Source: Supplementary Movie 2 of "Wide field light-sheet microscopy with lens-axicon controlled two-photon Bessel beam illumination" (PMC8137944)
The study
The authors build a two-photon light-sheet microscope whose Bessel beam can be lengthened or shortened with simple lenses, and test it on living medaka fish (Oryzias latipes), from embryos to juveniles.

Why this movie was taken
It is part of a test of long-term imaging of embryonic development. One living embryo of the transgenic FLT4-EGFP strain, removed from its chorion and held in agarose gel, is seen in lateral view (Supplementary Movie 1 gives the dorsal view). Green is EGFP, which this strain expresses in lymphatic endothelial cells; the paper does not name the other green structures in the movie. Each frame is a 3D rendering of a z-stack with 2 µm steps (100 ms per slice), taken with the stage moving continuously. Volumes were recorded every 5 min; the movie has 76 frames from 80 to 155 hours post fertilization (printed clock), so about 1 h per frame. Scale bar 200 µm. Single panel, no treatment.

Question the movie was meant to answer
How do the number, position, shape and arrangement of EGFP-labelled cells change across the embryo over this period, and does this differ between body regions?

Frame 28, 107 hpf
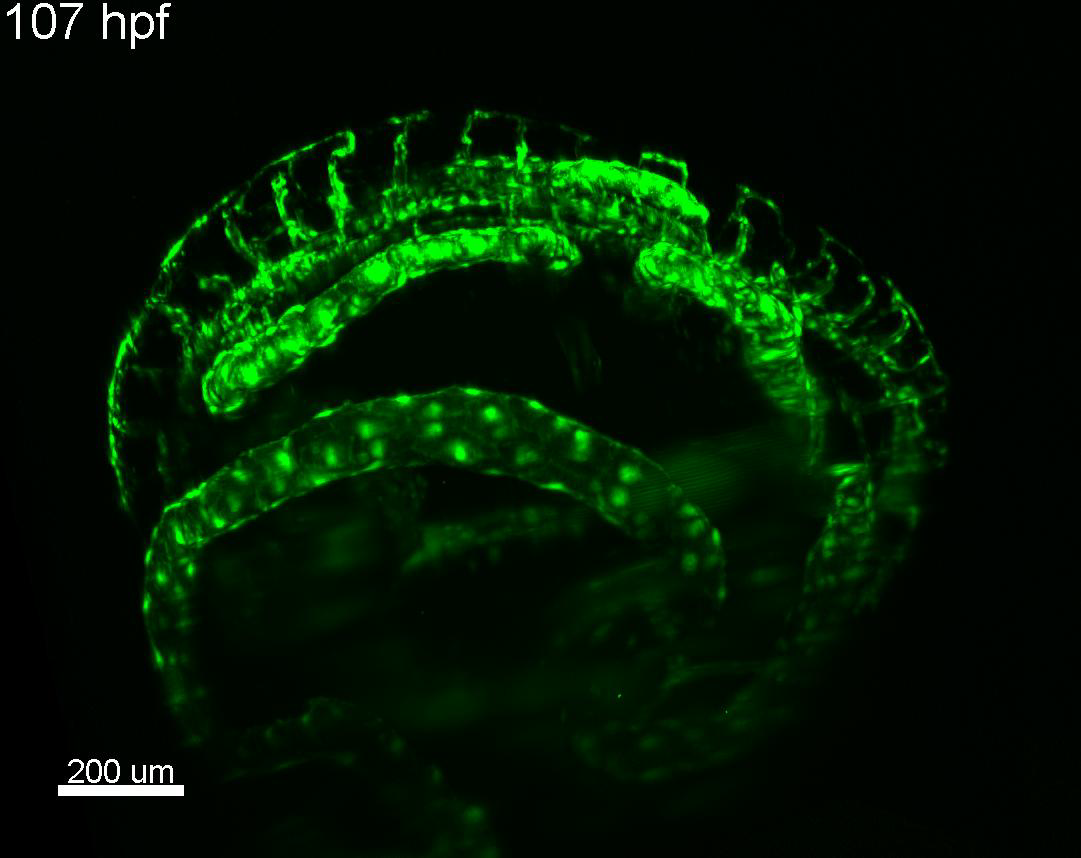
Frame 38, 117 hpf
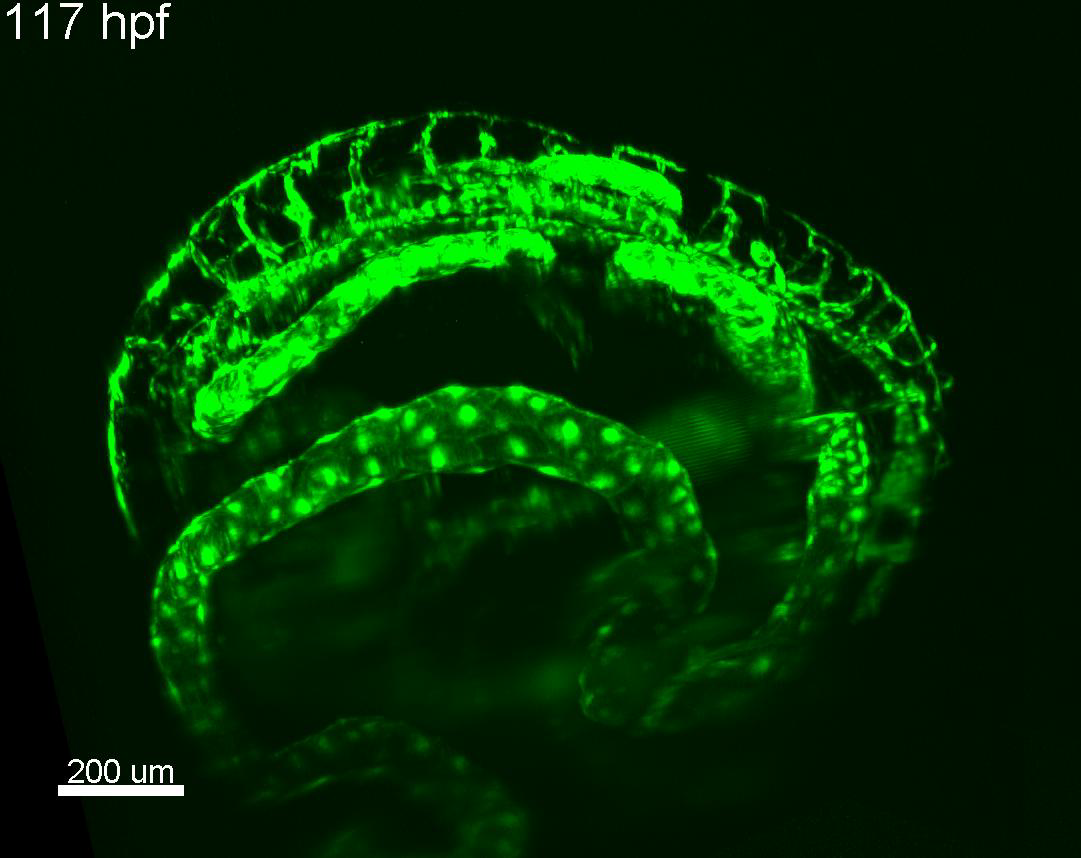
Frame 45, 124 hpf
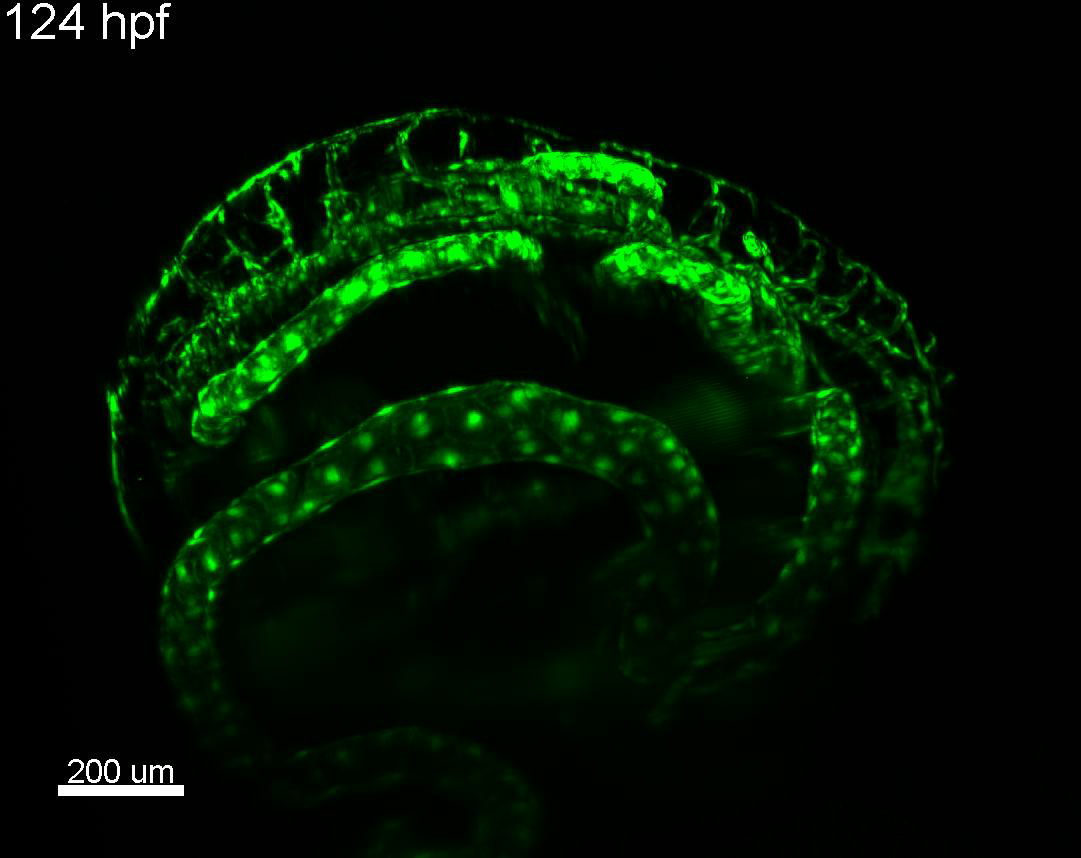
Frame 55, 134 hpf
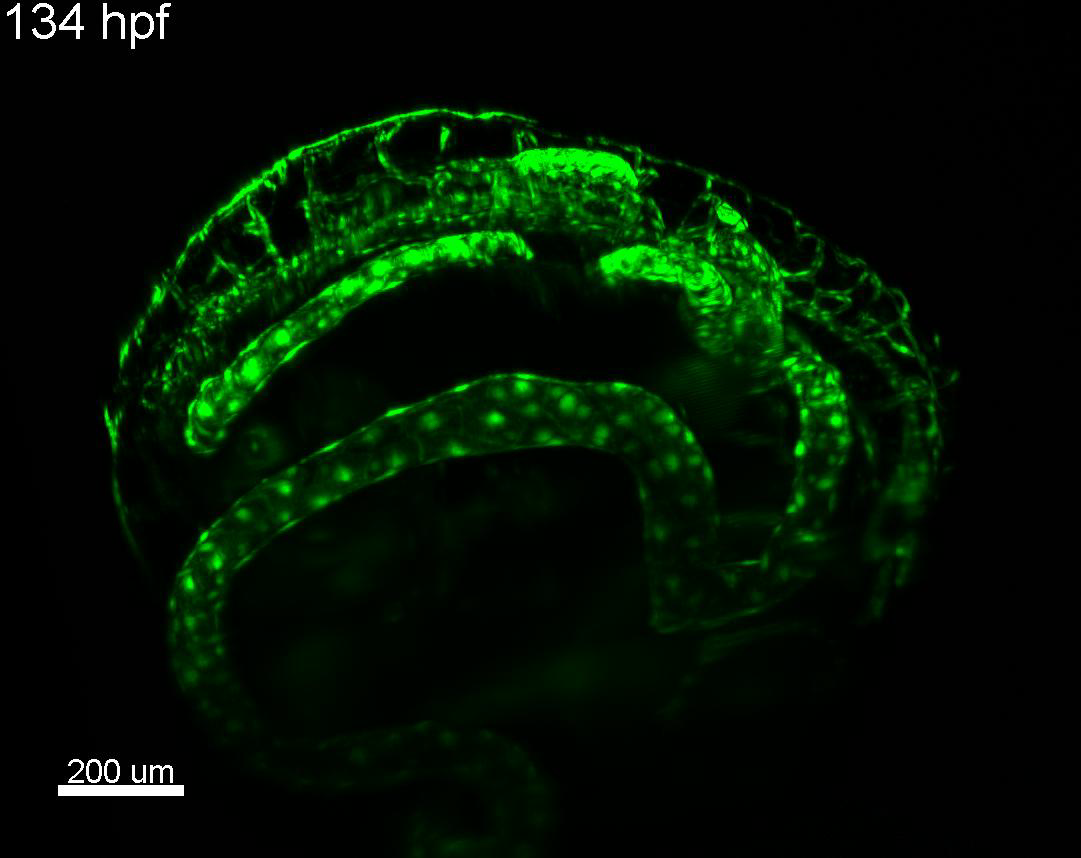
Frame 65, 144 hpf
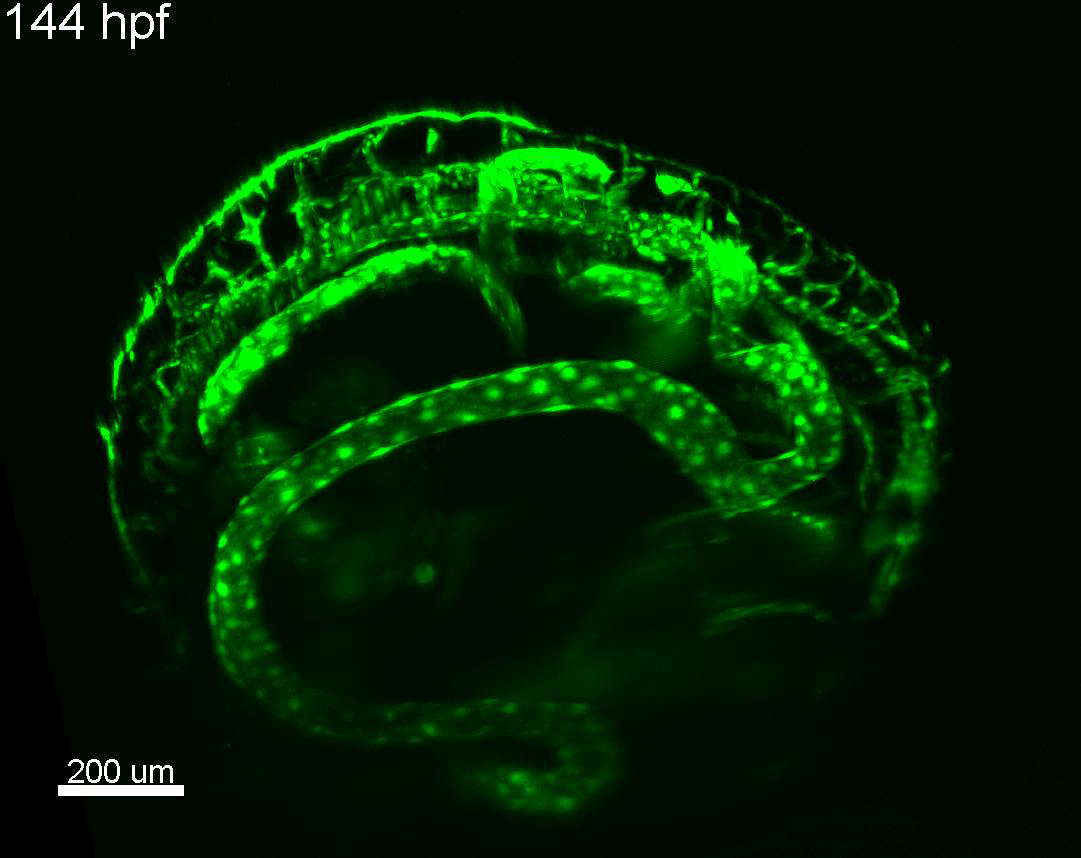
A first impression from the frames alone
A scalloped middle longitudinal strand adds a third tier and may be the best lymphatic candidate. Seen: a strand linking the feet of neighbouring columns is present by about 103 hpf. By 140-150 hpf it forms a scalloped line roughly midway between the dorsal line and the axis, clearest when the bright yolk loops roll out of the way at 147-150 hpf. Known: in zebrafish, lymphatic precursors gather at the horizontal myoseptum before forming trunk lymphatics. Inference: a middle longitudinal flt4-positive strand in medaka could be an equivalent, or a venous interconnection. The notes mention only one short stretch of it.

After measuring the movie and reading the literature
Broken side strand links upright vessels in medaka
In one living medaka embryo, a middle lengthwise vessel strand forms along one flank as separate bridges between the feet of upright vessels (4 bridges measured, 1 watched closing), with one tracked gap still open after two days; the movie cannot show whether it carries lymph or blood.

What the movie cannot tell comes first: no tracer, second marker, muscle channel or second embryo is available, so lymphatic identity and the horizontal myoseptum position are untested.

Medaka trunk vessels marked by FLT4-EGFP look, from the side, like upright columns between a dorsal line and a bright axial band. The first reader saw a scalloped third tier at the column feet. The side view alone cannot decide, because it stacks both flanks and bright yolk loops. Supplementary Movie 1 helps: its brightness changes match Movie 2's at r=0.998, so it is the same embryo and volume from above. Twelve landmarks matched by eye fit one two-view geometry better than any of 2,000 shuffles, though with residuals up to 13 px. From above, the strand is one thin line on the near flank, roughly 115-140 um from an interpolated midplane. So it is not just unrelated vessels projected together, although a near-midline line and far-side columns do overlie it.

The strand is not continuous. Of four bridges measured, one was present at 99 hpf, one was seen closing at 103-105 hpf as cells filled the space, one strengthened slowly and one could be measured only late. "About 103 hpf" is thus fair for the bridge watched. The next interval stayed open at its weakest point in 50 of 50 frames, 105-154 hpf (-0.11 to 0.13 of cord level), with a T-shaped stub standing in it, both ends free. Against this reading, bridge values dip briefly near frames 36-38, half of that interval read as partly filled before frame 34, and median signal inside the other half reached 0.25. Within-frame ratios guard against changing gain. The apparent clarity at 147-150 hpf reflects loops moving away.

Identity is inference. In the paper's 2-week larva, middle strands labelled spinal and lateral lymphatic look mostly green-only beside dextran-filled vessels, favouring an early lymphatic. But struts join a cord of unknown identity, and flt4 also marks veins in zebrafish. I put lymphatic at about 0.6, venous at about 0.3.

The passages read discuss the dorsal lymphatic; the bridges are visible but unmarked in Fig. 7b. In zebrafish, lymphatic precursors gather at the myoseptum and later move dorsally and ventrally. What is left as new is small: the timing of one bridge and one lasting gap, on one flank of one embryo. The medaka strain paper was not available to me.

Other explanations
1. Venous bridge between intersegmental veins, about 0.3. For: columns run from dorsal line to cord and the strand joins them where they bend; flt4 marks veins as well as lymphatics in zebrafish. Against: middle strands in the 2 wph larva look green-only, a later stage. Not excluded.
2. Unrelated vessels projected into one line, about 0.05 for the measured bridges. Against: each is a single thin line in the dorsal rendering as well, and the landmarks fit one geometry. For: a near-midline line and far-side columns do overlap in Movie 2, and depth is rough.
3. Transient clusters of migrating cells, below 0.05 as a full account. Cells fill interval B-C in frames 20-24, but B-C and D-E then persist for about 50 h.
4. Gain, saturation or masking by yolk loops, below 0.05 for the bridges. Gain varies, but open gap and closed bridge differ within the same frames. Masking does explain why the strand looks clearest in Movie 2 at 147-150 hpf.
5. For the gap only: a connection too dim to render, about 0.15. The weakest point never exceeds 0.13 of cord level, but a dim process cannot be excluded in a rescaled rendering.

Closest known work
Nearest opened: PMC8137944 (source; passages and figures): same strain, this experiment. Same: middle lymphatic tiers named in 2 wph larvae. Left as new: timing of one bridge and one lasting gap in one embryo.
PMC8205915 (passages opened): zebrafish; half of secondary sprouts make intersegmental veins, half migrate to the horizontal myoseptum as parachordal lymphangioblasts, later forming thoracic duct and dorsal vessel by 5 dpf. Same: flt4-positive cells midway up the trunk. Differs: species, and the myoseptum position is established there.
PMC9042226 (passages opened): zebrafish lymphatic cells leave the myoseptum dorsally or ventrally to make dorsal, intersegmental and thoracic vessels by 5 dpf. No lasting segmental bridges in the passages read.
PMC6737902 (passages opened): lymphangioblasts generally form where the vessel stays arterial; a possible cause of segmental irregularity, untested here.
PMC6397306 (abstract only): zebrafish lymphangioblasts also form a parachordal lymphatic vessel, the nearest named equivalent.
Ten searches found no open paper on medaka trunk lymphatic development. The source's strain reference (its ref. 32) was not found or read, so absence in print cannot be claimed.

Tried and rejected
Fixed-band kymograph for bridge timing: neighbouring columns and the cord enter the band, so it served only to show dark lanes; replaced by tracked intervals with hand-set anchors.
T-D in frames 26-33 (weakest 0.25, median 0.65) does not show a gap; it may include the stub or a real early contact, so T-D is used only from frame 34.
Depth relative to the horizontal myoseptum: not obtainable from rendered views with no muscle channel. The word "superficial" was dropped, because the body surface is not visible.
Movie 1 as an independent repeat: rejected.
"Bridges form one at a time" as a general rule: rejected, only 1 of 4 was seen closing.
Identity of the lateral cord and near-midline line: left open. Far flank: too faint to judge.

